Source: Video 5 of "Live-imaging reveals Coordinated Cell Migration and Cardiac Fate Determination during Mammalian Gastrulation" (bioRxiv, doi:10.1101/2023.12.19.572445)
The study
The authors culture mouse embryos from gastrulation (about E6.5-E7) to heart tube stage on a light-sheet microscope, manually track single mesodermal cells through their divisions, and relate lineage and migration to final cell type.

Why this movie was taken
It is one of three example movies, each following one progenitor, that show how final identity was judged, from position in the inner endocardial, myocardial or outer pericardial layer and from GFP level. Embryos are T-nEGFP-CreERT2/+; R26R-tdTomato; cTnnT-2a-eGFP, given tamoxifen (0.02 mg/g) before collection. tdTomato marks T/Bra-lineage cells (presumably the orange); cTnnT-2a-eGFP reports cardiomyocytes (presumably the blue; no colour key is given, and T-nEGFP may also contribute). Two panels show the same cells along xy (presumably left) and yz (presumably right). Images were acquired every 2 min; the printed clock, read as h:min, runs from 00:02 to 29:22. Scale bar 50 µm. Which embryo was used is not stated.

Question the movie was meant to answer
How do a labelled progenitor and its descendants move, divide and change shape, and where do they end up relative to the GFP signal?

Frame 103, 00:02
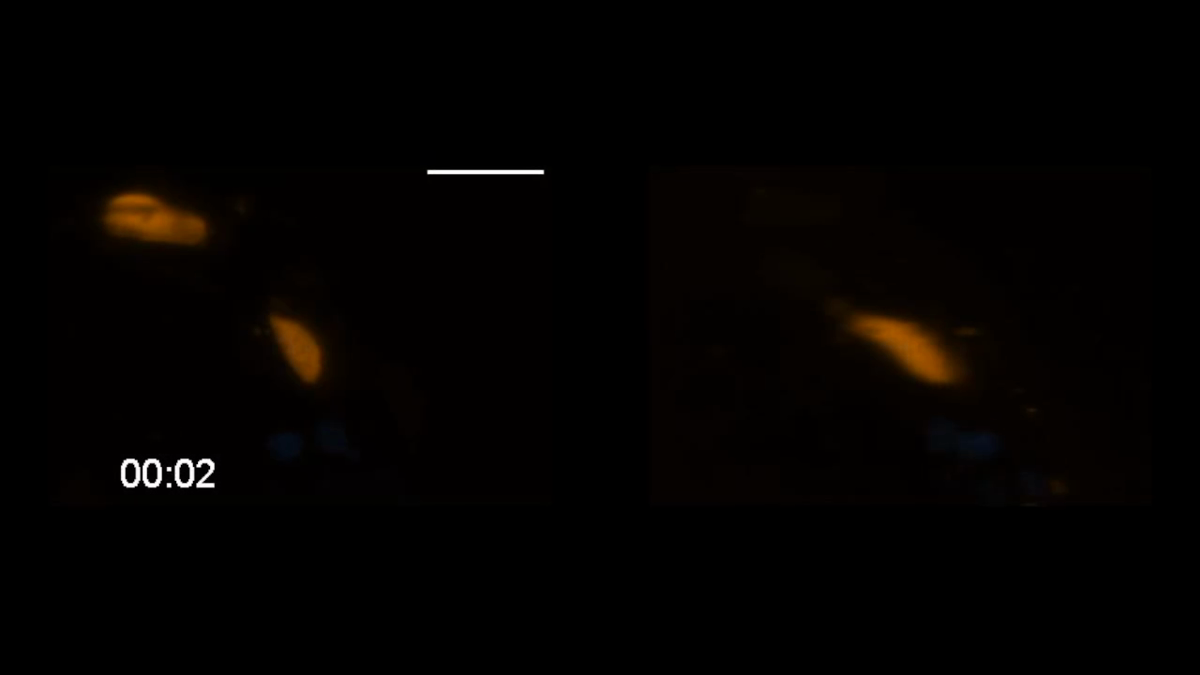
Nascent mesoderm is the system here. At gastrulation, epiblast cells switch on T/Brachyury, leave the epithelium through the primitive streak and migrate between the epiblast and visceral endoderm toward the future heart region. Other work shows that some join the cardiac crescent and become cardiomyocytes, while others form endocardium or pericardium. The opening title names this a pericardium progenitor, with xy on the left and zy on the right; that is the authors' verdict on its descendants, and nothing in the cell shows it yet. A low tamoxifen dose lets CreER recombine the reporter in only a few T-expressing cells, and daughters inherit tdTomato even after T is switched off, so a clone can be followed. Troponin T-linked GFP should appear only once cells differentiate as myocardium.

Labelling is sparse: one isolated tdTomato-positive cell lies about 80 µm from a second labelled body, whose cleft suggests two touching cells or one lobed cell. The isolated cell is a tapered spindle, roughly 30 µm long in xy and 45–50 µm in yz, as expected of a migratory mesenchymal cell. The yz section passes through it and misses the other body, so it is probably the tracked progenitor. It has no evident GFP. The faint, nucleus-sized GFP-channel signals nearby are probably T-nEGFP nuclei or autofluorescence, since troponin expression would be unexpectedly early.

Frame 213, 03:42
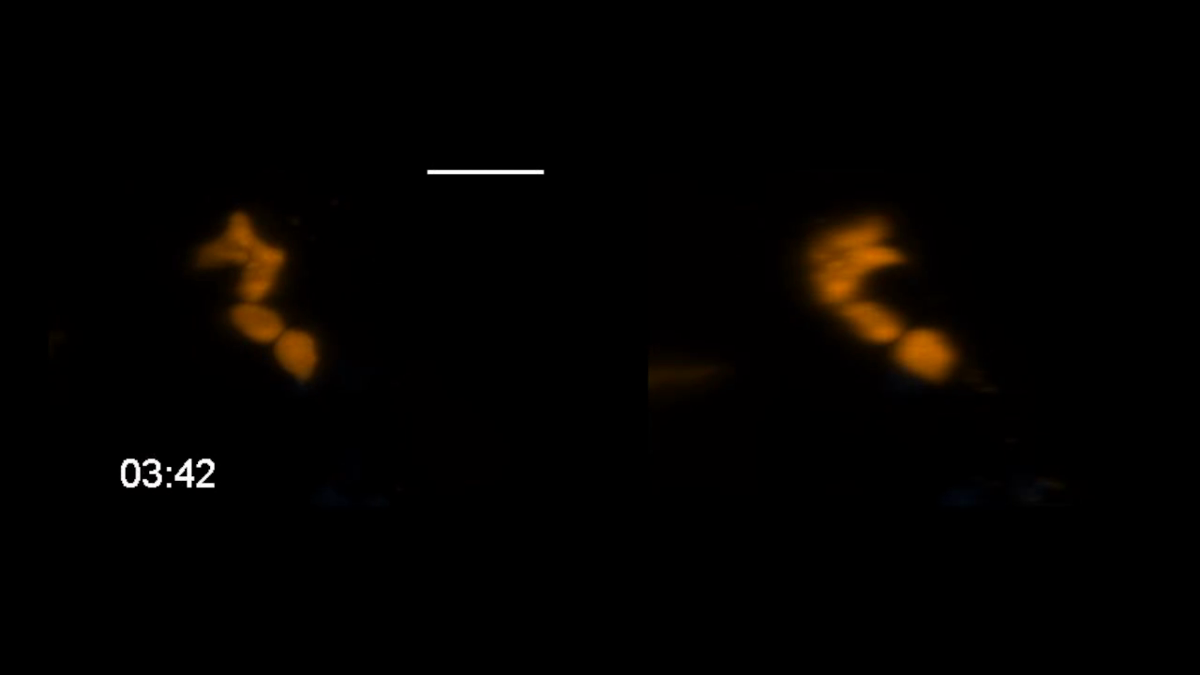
Both labelled groups divide in this interval, each after a textbook mesenchymal rounding. The neighbouring body draws in its tail, becomes a smooth sphere by 00:50 and is two round cells by 00:58, so it was one lobed cell at the start. Its daughters then spread into overlapping, branched shapes. The isolated progenitor divides later: still multi-pronged at 03:14, it rounds up between 03:22 and 03:30, is one body at 03:34 and two at 03:38. By 03:42 the daughters are smooth ovals, each about 20 µm long, lying end to end in both views. Both keep tdTomato, as expected of a recombined allele, and neither shows clear GFP.

Between divisions the cells change shape repeatedly, consistent with protrusive exploration. The two groups close from about 80 to 35–40 µm in xy and now nearly touch. Some relative migration therefore occurred, but tissue movement could contribute, and without a fixed landmark it is unclear which group moved. The nearby GFP-channel nuclei fade, as T-nEGFP would if those cells were switching off T, though they may also be leaving the section.

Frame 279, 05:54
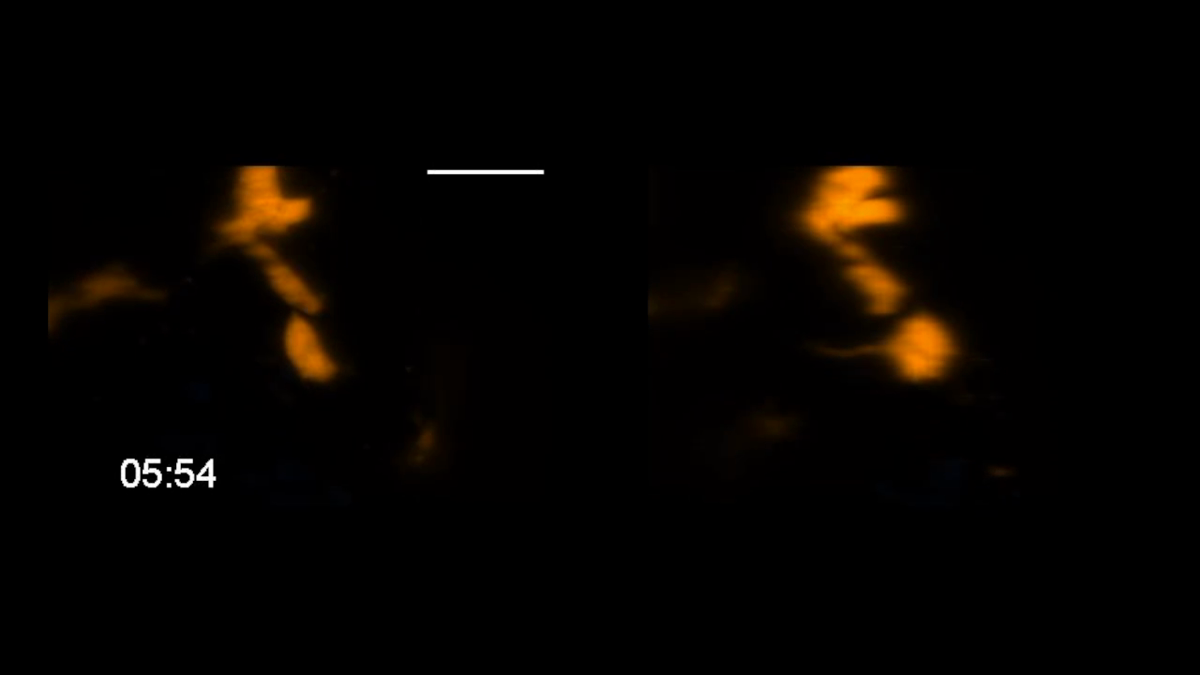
The new daughters leave their rounded, post-mitotic state and resume mesenchymal behaviour. By 04:06 one has stretched into a spindle and the other has put out short prongs, supporting the earlier reading of a division. The daughter farther from the neighbouring pair then extends a process mainly along z, reaching roughly 35–40 µm by 04:46. This process thins, thickens around 05:34 and is a fine strand again at 05:54, while the cell body barely advances. Such changes suggest cycles of actin-driven extension and retraction, probably probing matrix or neighbouring cells rather than steadily pulling the cell forward.

The sister stays close and sends a tapered tail toward the neighbouring pair, which shifts away and partly leaves the field. The earlier approach therefore did not continue, although tissue movement may contribute. All four cells shine brighter, perhaps from tdTomato accumulation, though imaging depth could also matter. None shows clear GFP, giving no sign of cardiomyocyte differentiation.

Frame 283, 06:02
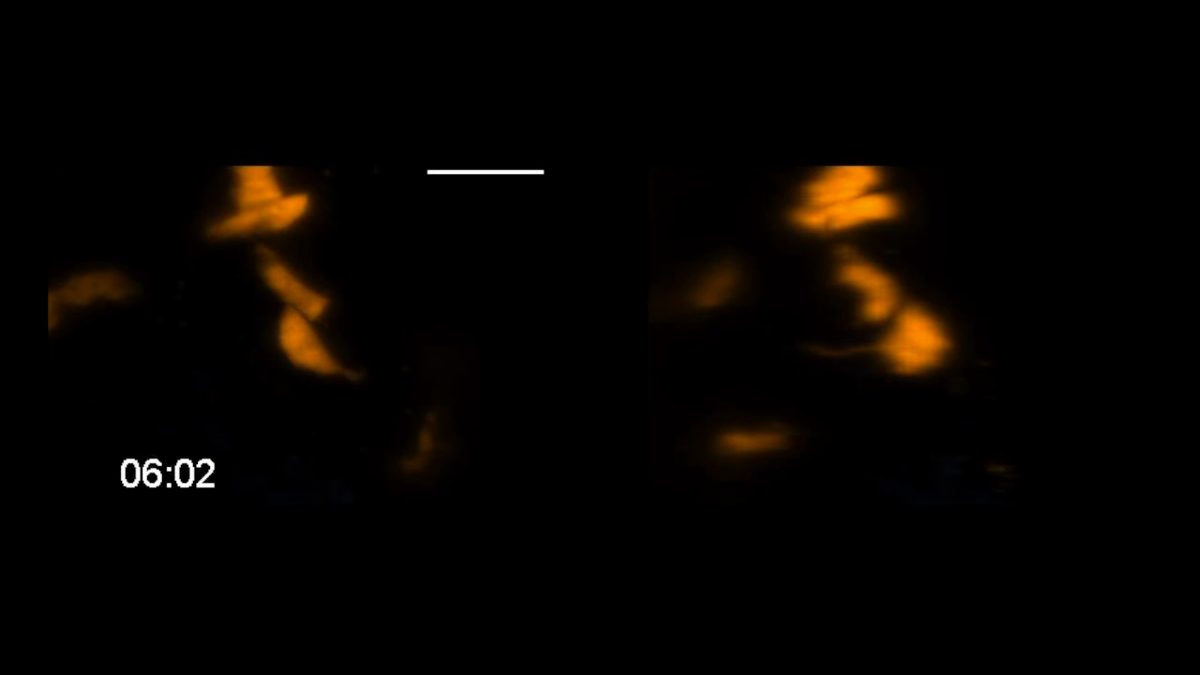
The daughters keep remodelling their protrusions without clear net migration. Over these 8 minutes, the daughter farther from the neighbouring pair keeps its fine z-directed process while extending a second one, roughly 10–15 µm long, in xy on the side away from its sister. Its body becomes more angular, consistent with traction at several attachment points. A mesenchymal cell with protrusions on two sides is probably still sampling directions rather than committed to one.

Its sister bends into a crescent in yz but stays closely apposed. The sister's tail now ends just short of the neighbouring pair, whose nearer cell lies as a more compact transverse spindle, so any contact between the groups was probably brief. Another labelled cell at the field's edge draws in a process by about 10 µm.

The complete tdTomato loss at 05:58, followed by the same cells at 06:02, is an acquisition dropout, not reporter shutdown. None of the tdTomato cells shows clear GFP.

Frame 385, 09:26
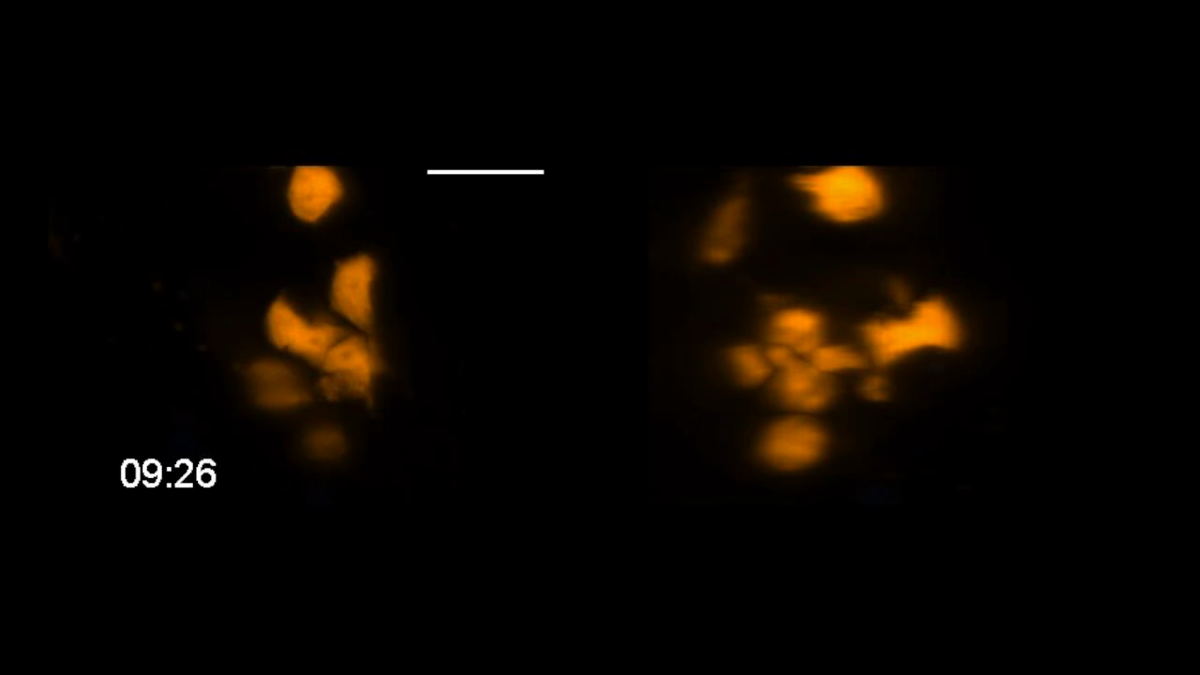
The tracked daughters rearrange within the mesoderm and become part of a larger group of labelled cells. By 06:38 the daughter farther from the neighbouring pair has lost its fine z-directed process, supporting the idea that it was exploratory. The two cells slide from end to end to side by side, then alternate between compact, curved and spindle shapes, staying close throughout, with no division evident in either.

From about 06:20 other labelled cells appear on the side away from the neighbouring pair: first two small bodies at the edge of the field, then larger ones. By 08:18 one lies beside the daughters' tapered ends, and by 09:26 several bodies crowd together, including a multi-lobed cluster in yz. They probably moved into view, since the group builds up over about three hours, but divisions among them cannot be excluded and the lobes do not give a cell count. Proximity alone does not make them kin. Active migration and tissue flow could both bring them together.

The neighbouring pair draws apart by 08:18. No labelled cell shows clear GFP.

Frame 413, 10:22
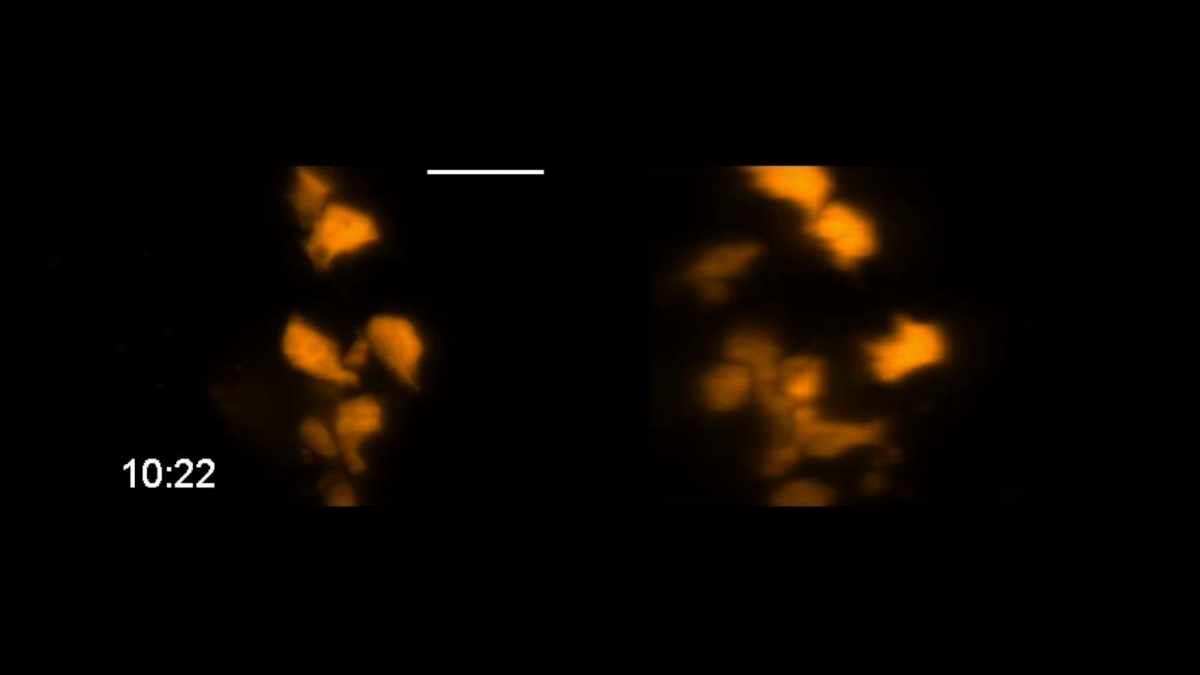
The crowded labelled group loosens, as mesenchymal cells can when they change neighbours without fixed epithelial junctions. At 09:26 the two daughters meet a third cell at their tapered ends. By 10:22 that cell lies clearly apart, a gap has opened between the daughters' bodies, and a fainter small body or process lies between them. In yz the cluster also spreads, and one of the newcomers, or several overlapping, forms a z-elongated profile around 10:06. This brief contact supports the view that proximity here is not evidence of kinship.

Labelled cells on both sides of the gap also shift the same way, away from the neighbouring-pair side, by roughly 15–30 µm in under an hour. Such shared displacement suggests tissue flow or embryo drift, with individual migration probably explaining the unequal distances. The daughters stay angular and tapered, consistent with continued adhesion and traction.

No division is evident, and no labelled cell shows clear GFP, so cardiomyocyte differentiation remains undetected.

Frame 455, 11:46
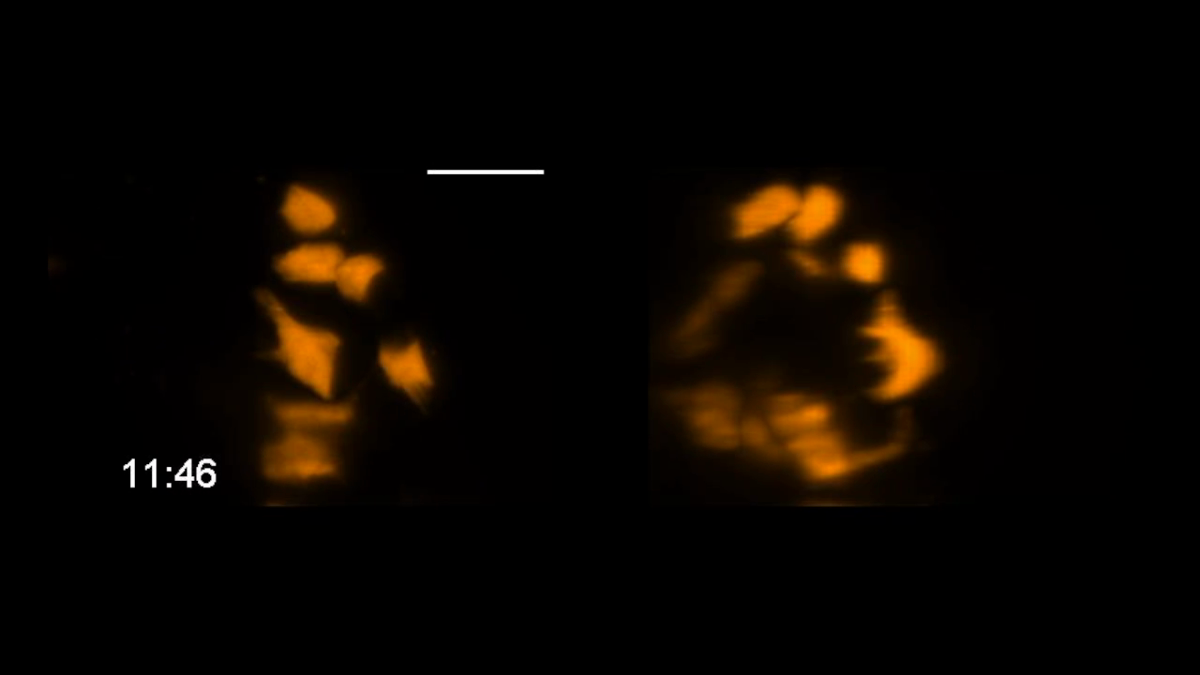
The labelled mesoderm keeps proliferating as it migrates. The nearer cell of what is probably the original neighbouring pair rounds up by 10:50, is two bodies by 10:58, and its daughters regain angular shapes by 11:34. Its presumed sister then rounds and, in yz, becomes two bodies by 11:46. A single outline in xy suggests a division along z. Divisions within about 45 minutes would fit sisters. If these are the cells born at 00:58, their cycles lasted about 10 and 10.7 hours, although continuity over that time is uncertain.

The tracked daughters stay separate and undivided, and one stretches to about 50 µm. The yz section passes through this larger daughter, whose profile becomes a crescent with a smooth outer face and prongs facing inward, so its protrusive activity now looks polarised. A cell in the other labelled group sends a thin, curving process toward it. Labelled cells thus border a dark region, perhaps a forming cavity or vessel space, but unlabelled tissue would look the same. No clear GFP appears.

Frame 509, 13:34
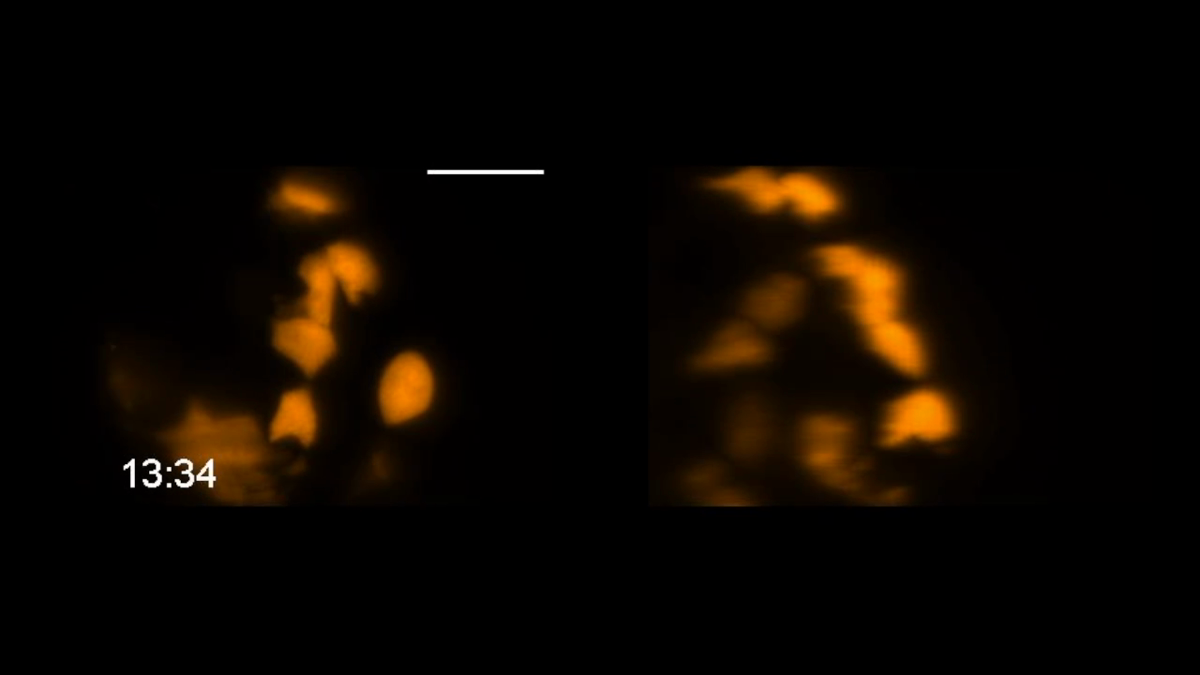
The tracked clone enters its second round of division. One daughter of the 03:38 division is still a single wedge at 12:58, loses its corners and rounds to a smooth oval by 13:14, and is two compact bodies at 13:18, lying end to end along its former long axis. By 13:34 both are angular again and joined only at a narrow point, consistent with late separation and re-spreading. This puts about 9.7 hours between its divisions. The other daughter loses its prongs and becomes a smooth oval about 30 µm long by 13:34, probably rounding for mitosis, though it has not split and lacks a clear yz counterpart.

From about 12:38, a cell beside the new daughters reaches toward their parent, and the cells form a chain along the dark region in both views. Contact is likely, but does not imply kinship; endothelial-like assembly is only one possibility. A dim profile across this region also becomes two-lobed, perhaps another division.

The other labelled group spreads and dims, probably moving partly out of view. No clear GFP appears.

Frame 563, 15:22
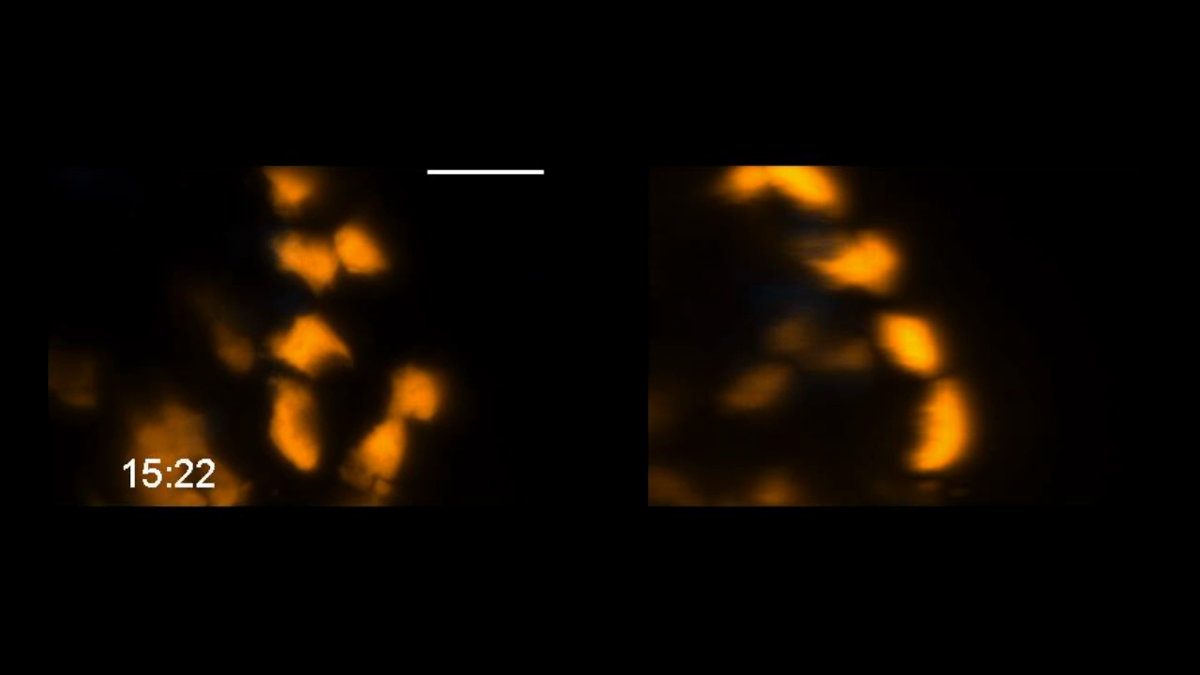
The second tracked daughter completes mitosis, bringing the clone to four cells if the tracking is right. The smooth oval, still whole at 13:38, is pinched in two at 13:42, and both halves are angular and spreading by 14:10. The two divisions fall about 25 minutes apart after roughly 10-hour cycles, so the sisters kept similar timing.

The first daughter's progeny stay end to end while the chain loosens: a gap opens between them and the labelled cells above. The lower one stretches from about 30 to 40 µm in yz, becoming a crescent along the outer arc, perhaps by flattening onto a tissue surface. Fine z-directed processes near the upper chain cells extend inward around 14:46–15:02, then fade.

Faint, diffuse GFP emerges inside the arc from about 14:15 and climbs steadily to 15:22, in tissue without evident tdTomato, while the space outside the embryo stays dark. This steady rise fits the first troponin reporter expression in neighbouring cardiomyocytes better than background. If so, the dark region was at least partly unlabelled tissue, not all cavity. The clone remains without clear GFP.

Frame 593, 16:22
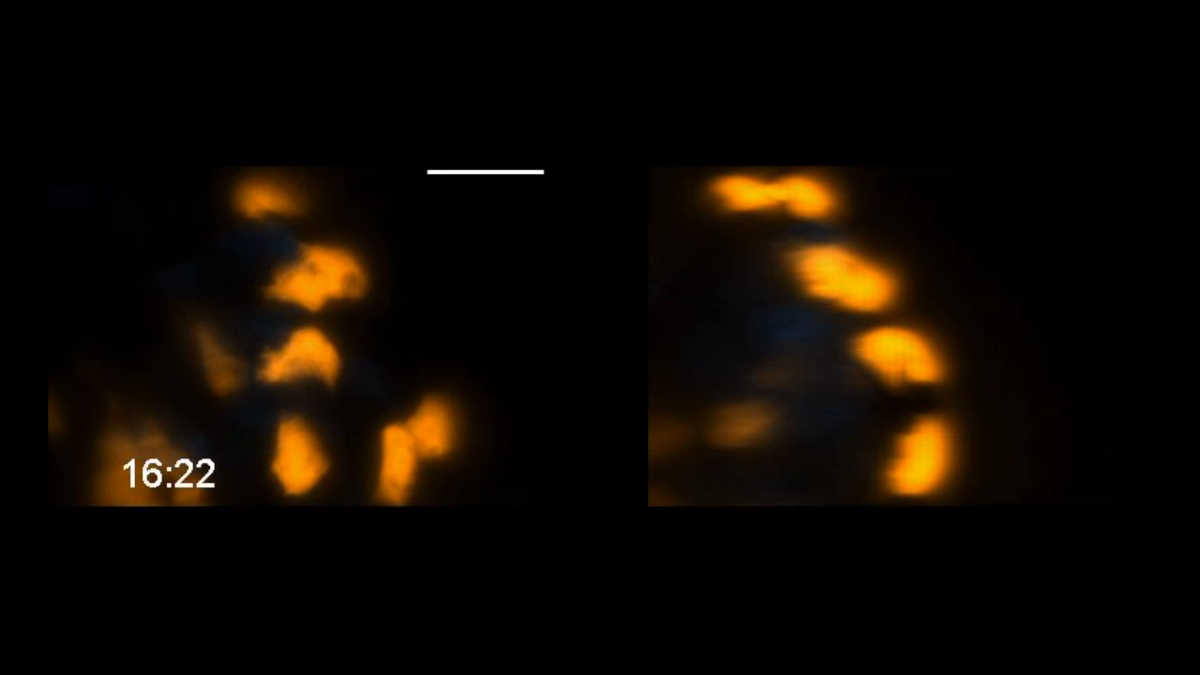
The tracked mesoderm loosens and remodels beside tissue that is probably starting to differentiate. The first daughter's two progeny, nearly touching at 15:22, are about 15 µm apart in both views by 16:22, mostly because the lower cell moves away. It also shortens and becomes blunter, so its earlier crescent was not stable flattening.

Its upper sister becomes cup-shaped by 15:34, with a thin rim curving around a dim, rounded space, then thickens into a crescent. It may be wrapping an unlabelled neighbour or enclosing fluid. One of the two upper chain cells shows a dark hole about 10 µm wide that persists but shifts toward its edge; a large vacuole, an unlabelled cell or a tdTomato-poor nucleus are all possible, so it is not proof of lumen formation. The two chain cells press together until their outlines merge. The other daughter's progeny stay joined.

GFP spreads between and inside the arc of labelled cells, rising about threefold within the hour, which strengthens the case for troponin expression nearby. The clone itself remains without clear GFP, mostly at the outer border of this tissue, which leaves both pericardial and late myocardial fates possible.

